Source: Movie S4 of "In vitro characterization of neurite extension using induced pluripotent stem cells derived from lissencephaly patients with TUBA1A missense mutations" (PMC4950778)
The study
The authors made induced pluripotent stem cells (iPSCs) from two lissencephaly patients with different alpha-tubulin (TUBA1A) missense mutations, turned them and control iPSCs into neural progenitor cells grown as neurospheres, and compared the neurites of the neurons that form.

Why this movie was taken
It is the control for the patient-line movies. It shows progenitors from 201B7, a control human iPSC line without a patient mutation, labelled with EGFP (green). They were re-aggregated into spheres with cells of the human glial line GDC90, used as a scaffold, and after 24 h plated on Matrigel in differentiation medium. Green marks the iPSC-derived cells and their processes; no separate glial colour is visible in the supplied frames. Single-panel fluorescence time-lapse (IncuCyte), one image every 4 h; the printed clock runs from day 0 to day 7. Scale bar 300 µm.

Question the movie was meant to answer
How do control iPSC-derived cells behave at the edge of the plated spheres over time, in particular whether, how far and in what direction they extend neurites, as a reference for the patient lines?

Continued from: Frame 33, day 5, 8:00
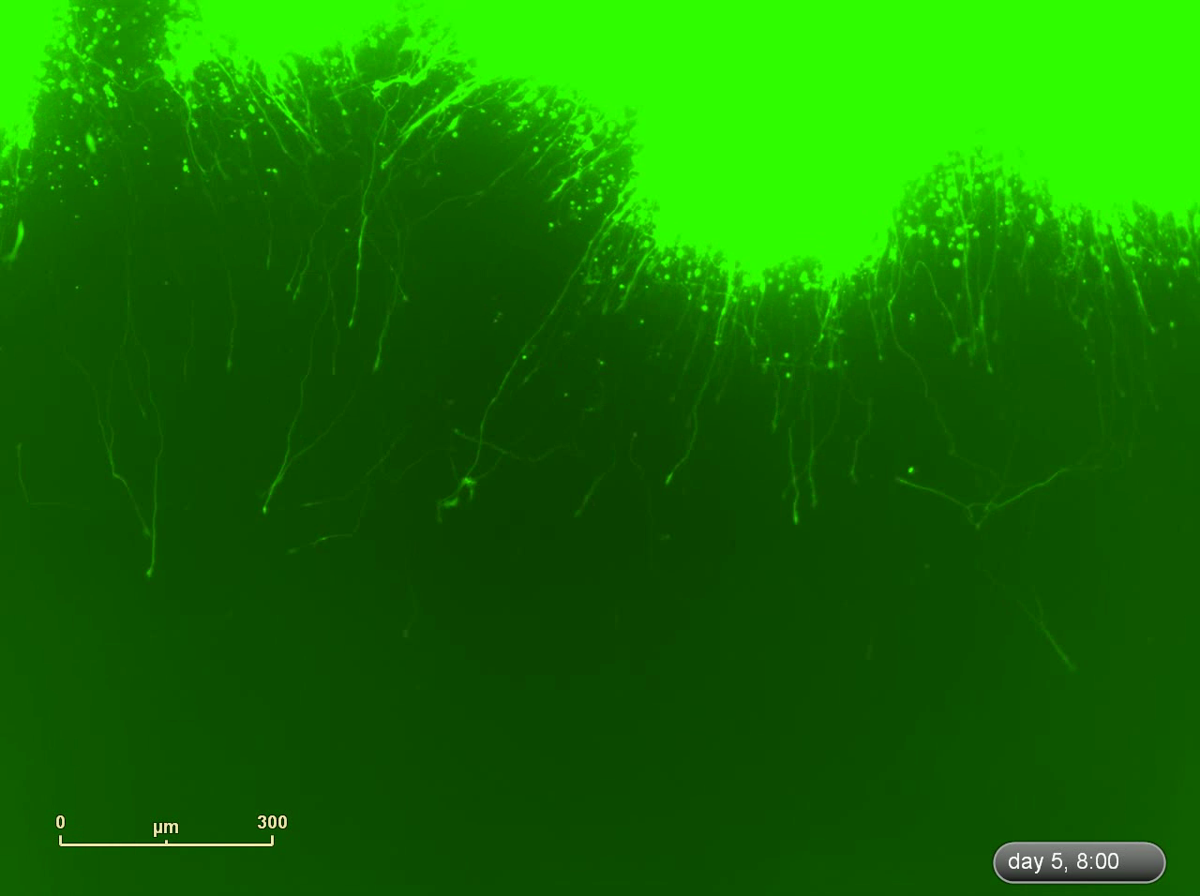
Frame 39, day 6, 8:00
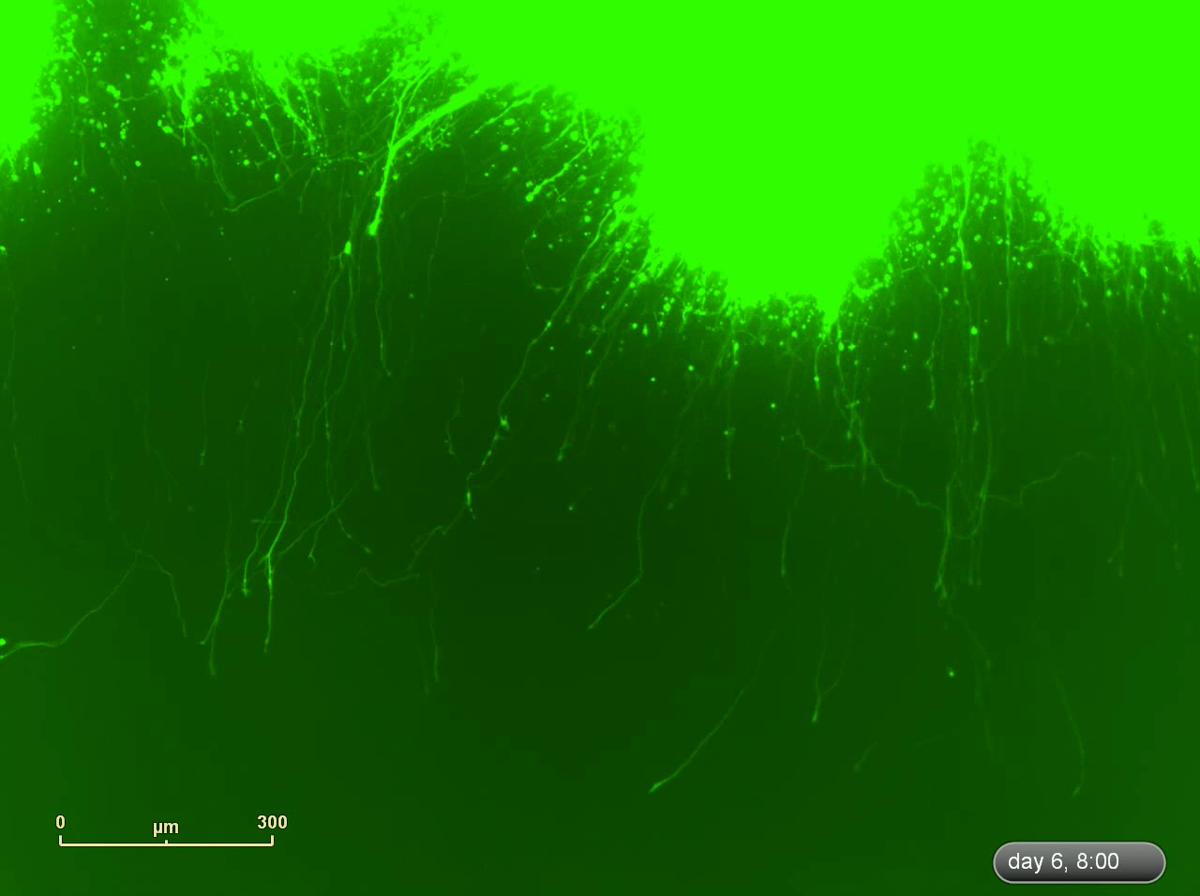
The control neurons now grow partly as bundles, and the farthest tips continue out to roughly 700–800 µm from the rim. In the left-hand cleft, bright strands rooted mainly on its central side gathered into a thick trunk whose blunt end crept outward at about 5–6 µm/h from day 6, 0:00, with long thin processes fanning out ahead. That persistence favours fasciculation over simple overlap, probably through neurite adhesion. A bright swelling separated from the trunk's end by 4:00 and moved ahead about 70 µm in the next 4 h, so a cell body may be leaving along the neurites; a large growth cone is the alternative.

A central-fringe process gained about 430 µm in 24 h (average 18 µm/h), unevenly, if it is the same one throughout, and veered diagonally. One left-hand leader bent obliquely by 12:00, then ran sideways to the field edge. The V-shaped arm's free end lengthened sideways toward the central lobe until 4:00, then thinned and frayed, while processes from the right-hand rim crossed it and continued.

The central leader's tangle opened into a longer reach, but its bright end pulled back by day 6, 0:00. Its beaded distal shaft could reflect varicosities, cargo build-up or early degeneration. Proximal growth remains radial; distal steering varies.

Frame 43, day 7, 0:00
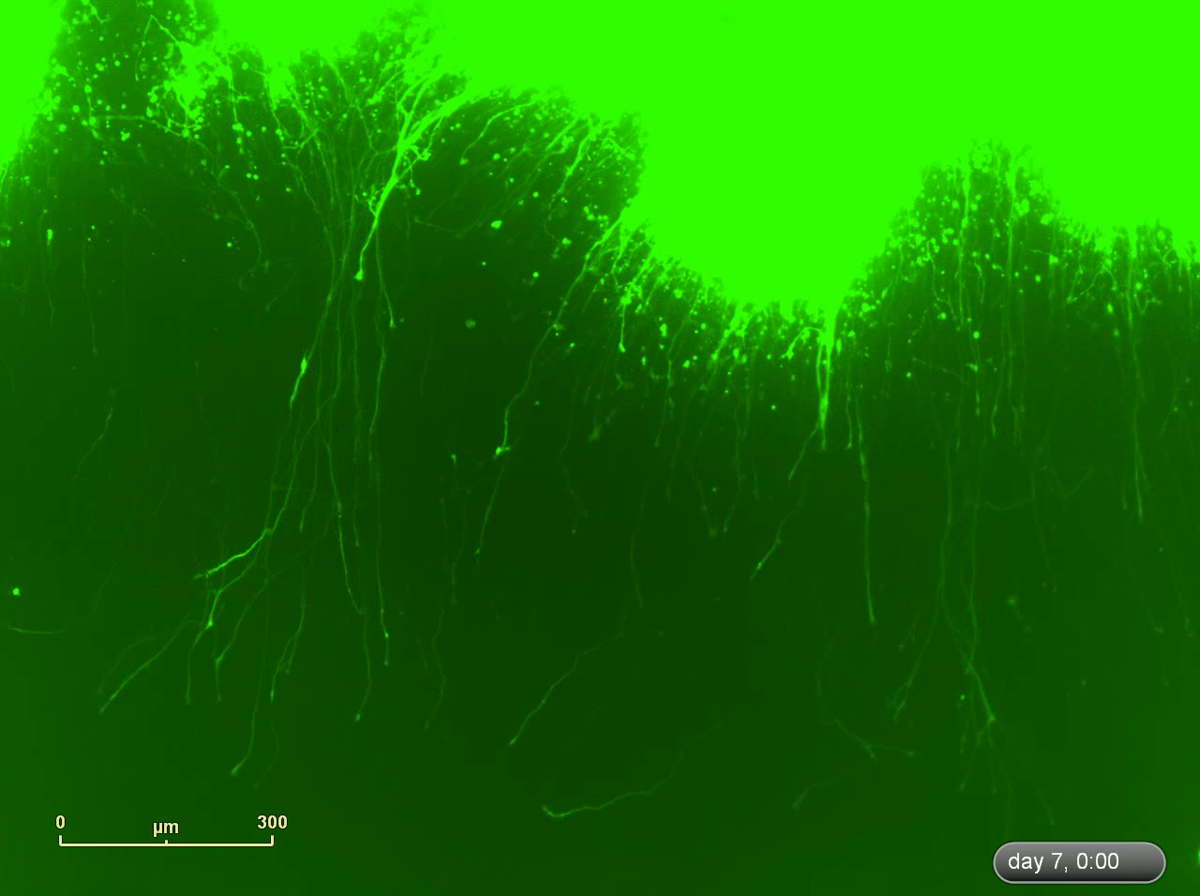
The control neurons are consolidating growth into bundles near the rim while tips keep spreading far out. At the central lobe, several strands converged at 12:00 and formed a thick trunk by 16:00. It reached about 190 µm by 20:00, then barely advanced, as thinner processes ran on ahead. Adhesion between neurites probably zips them together; in mouse olfactory axons, shaft adhesion drives zippering and tension opposes it (PMC5478281). Beside the trunk, the V-shaped arm lost its free half by 12:00, but the part rooted toward the right-hand sphere survived, held against vertical processes and increasingly crooked.

Ahead of the left-hand cleft's trunk, whose own end stalled after 16:00, the bright swelling travelled about 170–180 µm along thin processes at 8–13 µm/h and is now spindle-shaped. This favours a cell body migrating along neurites, although a large growth cone remains possible. Distal processes there fan out, with the farthest tip roughly 0.9–1 mm from the rim.

The central leader lost its distal tangle. Its swollen end drew back about 95 µm between 16:00 and 20:00, leaving bright fragments, and then a thin process extended about 140 µm beyond it. The distal part may have degenerated, but the remaining shaft could still grow or support growth. A diagonal process grew in a stop–start way and now ends in a hook, so distal steering stays variable around a mainly radial pattern.

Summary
Control iPSC-derived cells stay mostly in their spheres and send processes over Matrigel. In such neurons, actin-driven growth cones pull while alpha/beta-tubulin microtubules fill in and support the shaft; neither is labelled here. The rims were smooth on day 0, and short spikes appeared after about 8–12 h. Through day 2 the fringe thickened although single processes were lost, one after reaching about 250 µm. From day 3, leaders persisted and grew at about 15–20 µm/h between pauses, to roughly 400 µm by day 3, 8:00 and 600 µm by day 4, 8:00. One leader then turned, met another and ran back along its shaft before fading, while new leaders took over. On days 6–7, strands gathered into thick trunks near the rim, probably by neurite adhesion, while thin processes spread ahead to about 0.9–1 mm. Growth therefore combines extension, failure, steering and bundling. The saturated rim of the central lobe advanced only about 160 µm in seven days, partly through sphere flattening or cell emergence.

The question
The movie answers this partly. Control cells clearly extend long processes: fringes by day 2, leaders of about 400 µm at day 3, 8:00, and tips 0.9–1 mm out at day 7, 0:00. Direction is mainly outward and radial near the rim. Farther out, tips turn, cross and run sideways, as the V-shaped arm at day 5, 8:00 and the hooked process at day 7, 0:00 show. Rounded EGFP bodies also gather beyond the rims, so some cells probably migrate. In the study's glia-free movie of the same line, cells instead spread as a dense carpet by day 1, 12:00, while its other movie with glia shows a similar radial fringe, so process-led growth probably depends on the glial culture. The movie cannot prove neuronal identity, show what the glia do, or trace most shafts to a cell body. It is one field, without a patient line, so it describes a reference but cannot show a mutation effect.

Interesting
1. A bright swelling, finally spindle-shaped, moved outward along thin processes ahead of the left-hand cleft's trunk at 8–13 µm/h (day 6, 8:00 to day 7, 0:00). It could be a neuron or progenitor migrating along neurites, relevant to lissencephaly as a migration disorder. The study's high-magnification movie of this line shows spindle-shaped cells moving outward among neurites on days 6–7, and fibre-guided rodent cortical neurons in the slower range move at 6–26 µm/h (PMC2440755). Confidence is moderate; a large growth cone remains possible. A nuclear marker with doublecortin, imaged every few minutes, would decide.

2. Strands converged into trunks on days 6–7, and the central one formed within about 4 h. Shaft adhesion may zip neurites together against their tension, as in mouse olfactory axons (PMC5478281). Confidence is moderate for bundling, low for its cause. Blocking L1CAM or NCAM, or cutting strands with a laser, would test this; confocal imaging would exclude overlap.

3. The sharply turned leader met the central leader by day 4, 12:00, and a growth-cone-like end then ran along that neurite toward the opposite rim at about 25–40 µm/h, faster than most tips on open matrix. A neighbouring neurite may be a better track than Matrigel. Confidence is moderate, because a new branch of the contacted neurite could look the same. Two-colour labelling of the spheres and imaging every few minutes would separate these.

